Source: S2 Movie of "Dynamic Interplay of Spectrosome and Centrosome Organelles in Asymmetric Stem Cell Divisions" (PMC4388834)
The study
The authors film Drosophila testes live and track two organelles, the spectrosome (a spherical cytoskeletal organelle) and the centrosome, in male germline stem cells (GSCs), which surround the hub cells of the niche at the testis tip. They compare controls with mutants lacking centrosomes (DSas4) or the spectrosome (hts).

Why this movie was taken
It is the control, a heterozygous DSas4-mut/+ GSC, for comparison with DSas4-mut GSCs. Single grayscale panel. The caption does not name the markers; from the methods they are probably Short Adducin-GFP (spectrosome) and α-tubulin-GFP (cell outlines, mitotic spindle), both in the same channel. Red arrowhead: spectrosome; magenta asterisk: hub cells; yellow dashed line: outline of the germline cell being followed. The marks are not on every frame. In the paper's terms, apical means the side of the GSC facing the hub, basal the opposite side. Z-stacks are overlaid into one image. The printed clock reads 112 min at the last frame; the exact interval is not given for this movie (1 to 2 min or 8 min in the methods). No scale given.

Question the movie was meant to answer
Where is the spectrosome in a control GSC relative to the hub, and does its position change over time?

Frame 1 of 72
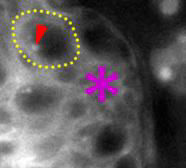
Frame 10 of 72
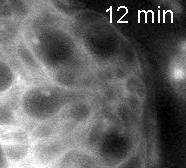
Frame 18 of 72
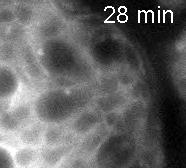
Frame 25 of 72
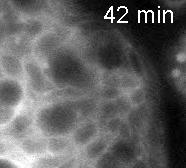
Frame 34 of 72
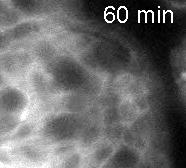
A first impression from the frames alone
A presumptive spectrosome travels around an interphase nucleus from its basal to its hub-facing end and then stays there. Seen: the spot starts at the basal shoulder of the nucleus, passes the middle of one flank by about 10-14 min, reaches the hub-facing shoulder by 22-28 min and the apical end by 34-38 min. It is still just beyond that end at 50 min. No mitosis occurs, and the elongated nucleus keeps its orientation for most of the transit. The followed GSC shares the field and drift, yet its spot stays basal. Inference: the organelle may be transported along the nuclear surface, perhaps captured near an apical centrosome, so spectrosome position could be a cell-cycle state rather than a fixed property. Rotation of the cell out of the plane, or the spot being another organelle, remains possible.

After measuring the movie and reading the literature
A germ-cell organelle crosses toward its niche
In one germ cell of a control fly testis, a bright spot that is probably the spectrosome moved in about 36 minutes from the side away from the niche to the side facing it, without the cell dividing, while the same organelle in the neighbouring stem cell stayed on the far side.

This is one crossing in one cell. Whether the spot is a spectrosome, what moves it and how often this happens cannot be tested here: there is no second colour, nuclear landmark, z-stack or cell-cycle marker.

Male germline stem cells carry a spectrosome, which in controls usually lies away from the hub. In the movie made to show this, an unmarked neighbour behaves differently. Its spot starts at the basal shoulder of the nucleus, 8.6 px behind the centre, passes mid-flank at 8-10 min, pauses at +8 to +13 px from 18 to 30 min, and lies beyond the hub-facing end at 36-54 min. A kymograph shows the same path, and a search without hand seeds agrees in 28 of 28 frames, scoring 83 against 50 for the best rival path. Drift fails as a cause: positions are relative to the nucleus, whose axis hardly turns, and the followed stem cell in the same field keeps its spot basal.

Several measurements count against a simple reading. The spot dims at 32-42 min, where contrast overlaps noise. It is smaller than the arrowed spectrosome (FWHM 4.9 vs 6.5 px) and has a weak companion at first. It is lost after 54 min, so its apical stay is seen for only about 20 min. A narrower seedless search lost it in 7 frames. Yet the apical site was empty before 32 min, which argues against two separate spots.

A spectrosome is still the likeliest identity, as cells without centrosomes show similar single spots. A centrosome returning to the hub is the main rival; about 20% of interphase centrosome measurements in wild type are misoriented, and the followed cell also has a weak second maximum that could be a centrosome.

Counting all cells with a followable spot in four movies, 1 of 6 crosses toward the hub, 1 of 3 among controls and wild type; one mutant cell crosses the other way. S3 and S6 show no crossing, partly by eye because nuclear tracking failed there.

The paper reports mobile interphase spectrosomes and apical-to-basal switching before mitosis, but plots no basal-to-apical class among 23 wild-type and 24 mutant cells. In female stem cells, displaced spectrosomes return to the niche side after cytokinesis. What is left as new is a single male control example in this direction, away from mitosis: a real movement of a known kind, worth a two-colour repeat but not a claim about mechanism or frequency.

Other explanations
1. The spot is a tubulin-labelled centrosome (about 0.20). For: it is smaller than the followed spectrosome, is double at first, and a return to the hub side fits a misoriented centrosome; the paper gives interphase centrosome misorientation in wild type as about 20% (Fig 4A). The followed GSC also has a weaker second maximum (12-19 against 25-36) about 8-10 px from its main spot in most frames, so I withdraw my earlier statement that no second spot is present; it may be cell edge or a centrosome. Against: the moving spot (mostly 21-33) is closer in strength to the arrowed spectrosome than to that second maximum.
2. Nucleus or cell rotation carries the spot (about 0.08). Against: steady outline axis, steady neighbours. A nucleus spinning inside an unchanged outline is not excluded, as there is no landmark.
3. Two spots, one fading at 32-42 min and another appearing apically, or an overlap from another depth (about 0.09). For: dimming, z-overlay. Against: the apical site is empty before 32 min, and the seedless path is continuous. The first part, -9 to about +12 px, does not depend on this interval.
4. Drift or noise (about 0.01): nucleus-centred tracks, same-field control and mirror, random and seedless tests exclude it.

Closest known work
PMC4388834 (source, opened): same organelle and tissue; interphase mobility and apical-to-basal switching reported. New relative to it: one basal-to-apical crossing in a control cell well away from mitosis.
PMC8489027 (opened, passages read): nearest outside paper. In live female GSCs, 4 of 11 followed spectrosomes moved to the posterior and, after cytokinesis, re-localised to the anterior, niche side and fused with a remnant there. Same: a return to the niche side. Different: females, where apical is the normal place, GFP::Par-1, and fusion with a remnant.
PMC3592921 (opened, passages read): Orbit on male spectrosomes; no movement in those passages.
PMC4391501 (opened, searched for 'spectrosome', no match): male GSC centrosome orientation, relevant if the spot is a centrosome.
PMC2930853 (abstract only): centrosome orientation in male GSCs.
Left as new: a single male, control example in this direction.

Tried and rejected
Nearest-maximum tracker lost the spot after frame 11. First kymograph used wrong table columns and was discarded, then remade. Seedless tracking with an 18 px limit failed in 7 of 28 frames; 22 px agreed in all. Following the spot after 54 min failed. In the other movies, the nuclear centre drifted off in S3's followed cell and S6, and S1's late track had contrast of only 1.2; those numbers are not used. S1's measured early part, +16.7 falling to +6.9 px, shows departure from the apical side only; the full crossing there rests on the caption and frames. Drift, repeats and noise were rejected as causes. No speed in micrometres is given, as there is no scale. Searches for other male spectrosome migration found only the source and the female study.

